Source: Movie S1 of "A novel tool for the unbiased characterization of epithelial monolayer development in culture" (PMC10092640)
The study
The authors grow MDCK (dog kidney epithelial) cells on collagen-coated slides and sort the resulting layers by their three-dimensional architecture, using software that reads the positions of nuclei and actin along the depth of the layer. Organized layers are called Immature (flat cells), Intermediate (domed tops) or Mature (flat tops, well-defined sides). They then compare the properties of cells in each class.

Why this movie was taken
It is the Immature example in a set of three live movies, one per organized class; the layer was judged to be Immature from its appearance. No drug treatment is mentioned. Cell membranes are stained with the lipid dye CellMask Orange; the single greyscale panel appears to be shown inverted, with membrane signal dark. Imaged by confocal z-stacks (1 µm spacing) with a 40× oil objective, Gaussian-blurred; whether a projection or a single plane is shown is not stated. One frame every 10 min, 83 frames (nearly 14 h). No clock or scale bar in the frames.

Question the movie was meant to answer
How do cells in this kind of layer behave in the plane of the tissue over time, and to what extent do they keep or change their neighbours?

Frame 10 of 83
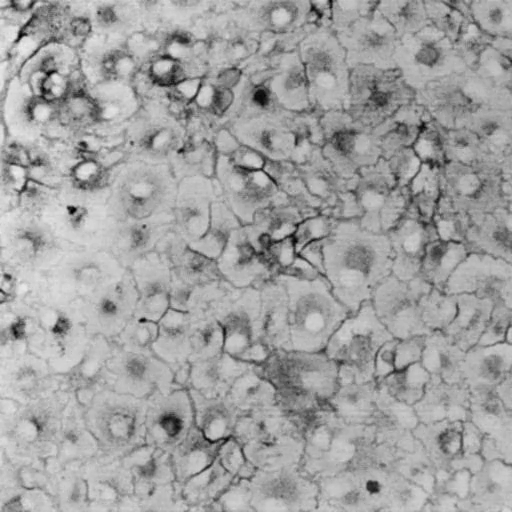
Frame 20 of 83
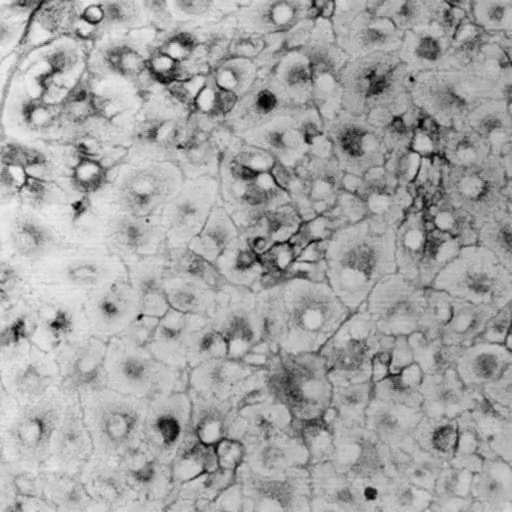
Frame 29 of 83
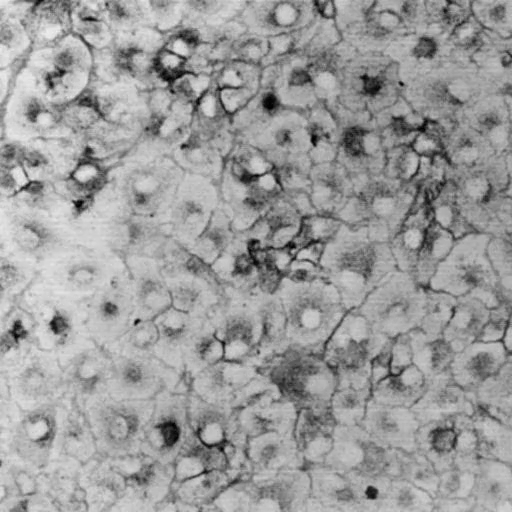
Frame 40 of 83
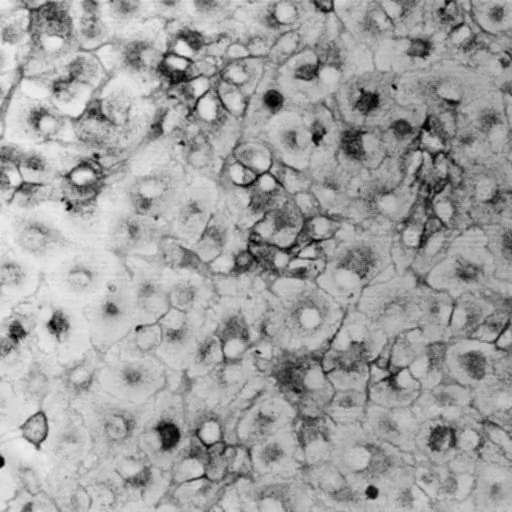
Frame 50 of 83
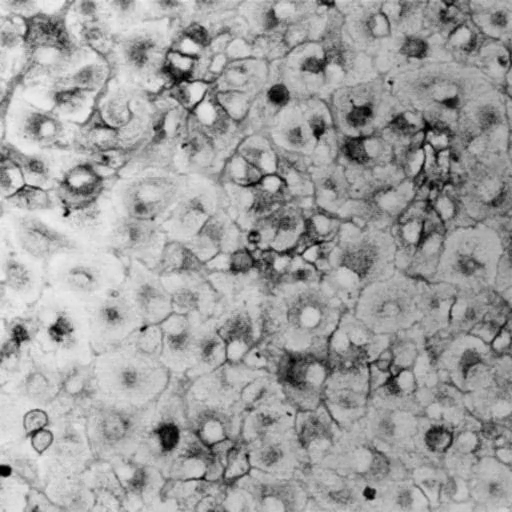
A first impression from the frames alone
A fixed dot becomes joined by a thin line to the juxtanuclear membrane patch and keeps that link for hours. Seen: a tiny dense dot sits below this cell's pale region from about frame 10 and stays there, while the cell has a separate grainy patch beside the probable nucleus. From about frame 45 to 52 a thin line joins patch and dot. It sharpens by frames 64 to 68 and is still present at frame 83, about one nuclear width long, with the dot at its end. The notes do not mention it. Known: the centrosome, Golgi and recycling endosomes usually lie in such a patch. MDCK cells can carry a midbody remnant on the apical surface, and they grow primary cilia with base near the centrosome. Inference: this could be a midbody remnant with a membrane tether, a long cilium lying flat, an endosomal tubule, or a membrane fold pinned by an attached particle. The dot comes before the line, which favours tether or tubule over a cilium growing outward from its base.

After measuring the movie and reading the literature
Wandering dot lodges against an older thin line
In one spot of one movie, a tiny membrane-rich dot drifts out from the centre of one flat kidney cell and comes to rest against a line that was already there, most likely an existing cell edge, so the apparent thread from the dot to the neighbouring cell's central patch did not grow between them.

This is one event in one movie. The first reader saw a dot that stays put beneath a pale nucleus and is later joined to that cell's juxtanuclear patch by a new thin line. The dot is real, and so is the late arrangement of patch, line and dot. The order of events and the ownership are wrong.

First, what speaks against my own account. While the dot is attached, no border can be detected beyond it, and before contact the line moves with the upper cell's nucleus rather than with the lower cell. Its strength is not unusual for this field. So I cannot show that the line is a border throughout, and height cannot be tested from one grey panel.

What is seen: the dot is followed in 83 of 83 frames. It begins on the juxtanuclear patch of the cell below, leaves at frames 9-13, crosses pale cytoplasm and reaches the line at about frames 25-27. Whole-field drift is far smaller. The line is there first: in frames 1-9 it forms the lower edge of the upper cell and runs to a junction, and a kymograph shows it throughout. The upper patch arrives last, sliding on to the line's left end at about frames 57-66. From frame 65 dot and line part in height by 3-7 pixels, with a gap at frames 68-73.

I therefore put about 0.85 on the negative result that no tether grew between patch and dot at frames 45-52, and about 0.55 on the line being a cell border or overlapped edge. A fold of the upper cell's membrane pinned by the dot is the main rival (0.25). During contact the line moves with the lower cell (r 0.81), which favours a shared border.

The dot's identity and what moved it are untested. In MDCK cells midbody remnants are known to keep a stalk and move from edge to centre (PMC7873843). This one moves the other way; a second dot in the movie moves inwards. Neither has a marker. In S2 and S3 none of the 28 listed tracks moves more than 5 pixels, but crowded vertices make that comparison weak.

The paper uses this movie only for correlation decay and neighbour exchange, and its Fig. 4A inset covers the spot. The raw stack with midbody and junction markers would decide what dot and line are. As a newly formed tether, the finding does not stand.

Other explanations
1) Fold or ruffle of the upper cell's membrane pinned by the dot: about 0.25. For: arc concentric with the upper nucleus, moves with it before contact, stops at the dot, darkens late. Against: joins the border junction in frames 1-9; moves with the lower cell during contact.
2) Midbody remnant with a true membrane stalk: about 0.1. For: most MDCK remnants have a stalk. Against: the line predates contact and is about 15 um long; the published movement is edge to centre, this is centre to edge. The dot may still be a remnant without this line being its stalk.
3) Flat primary cilium: under 0.03. Against: length; dot began on the other cell's patch.
4) Endosomal tubule from the patch: about 0.02. Against: patch and line separate until about frame 57.
5) Drift or repeated frames: excluded for the dot's motion.

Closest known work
Nearest, opened in passages: PMC7873843, a review of MDCK midbody remnants: they sit first at the apical edge near junctions, mostly keep a membrane stalk, and move to the centre before cilium formation. Same: a compact membrane-rich dot moving between patch and edge in MDCK. Differs: opposite direction, no marker, line older than the contact. Left as new: at most one unmarked dot moving centre to edge. A second dot in this movie moves in to its own cell's patch, fitting the published direction, also unmarked. PMC8361273 (opened, passages): imaging protocol for MDCK remnants, no dynamics in what I read. PMC10092640 (source, opened): none. PMC6639393 and PMC7994562 (not opened, search results of): uptake of remnants by other cells.

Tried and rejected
First dot detector had too high a threshold, missed even this dot, discarded. Second found mainly vertices in S2 and S3. Third, requiring isolation, recovers this dot in frames 25-40 and gives 29 tracks in S1, 18 in S2, 39 in S3; most are not free dots, so the counts are not compared. Ridge strength does not single out the line. Co-motion and right-end tests were run to separate border from fold: mixed, leading me to lower the border reading from 0.7 to 0.55. No division seen in these two cells in the viewed frames. Searches: checks.

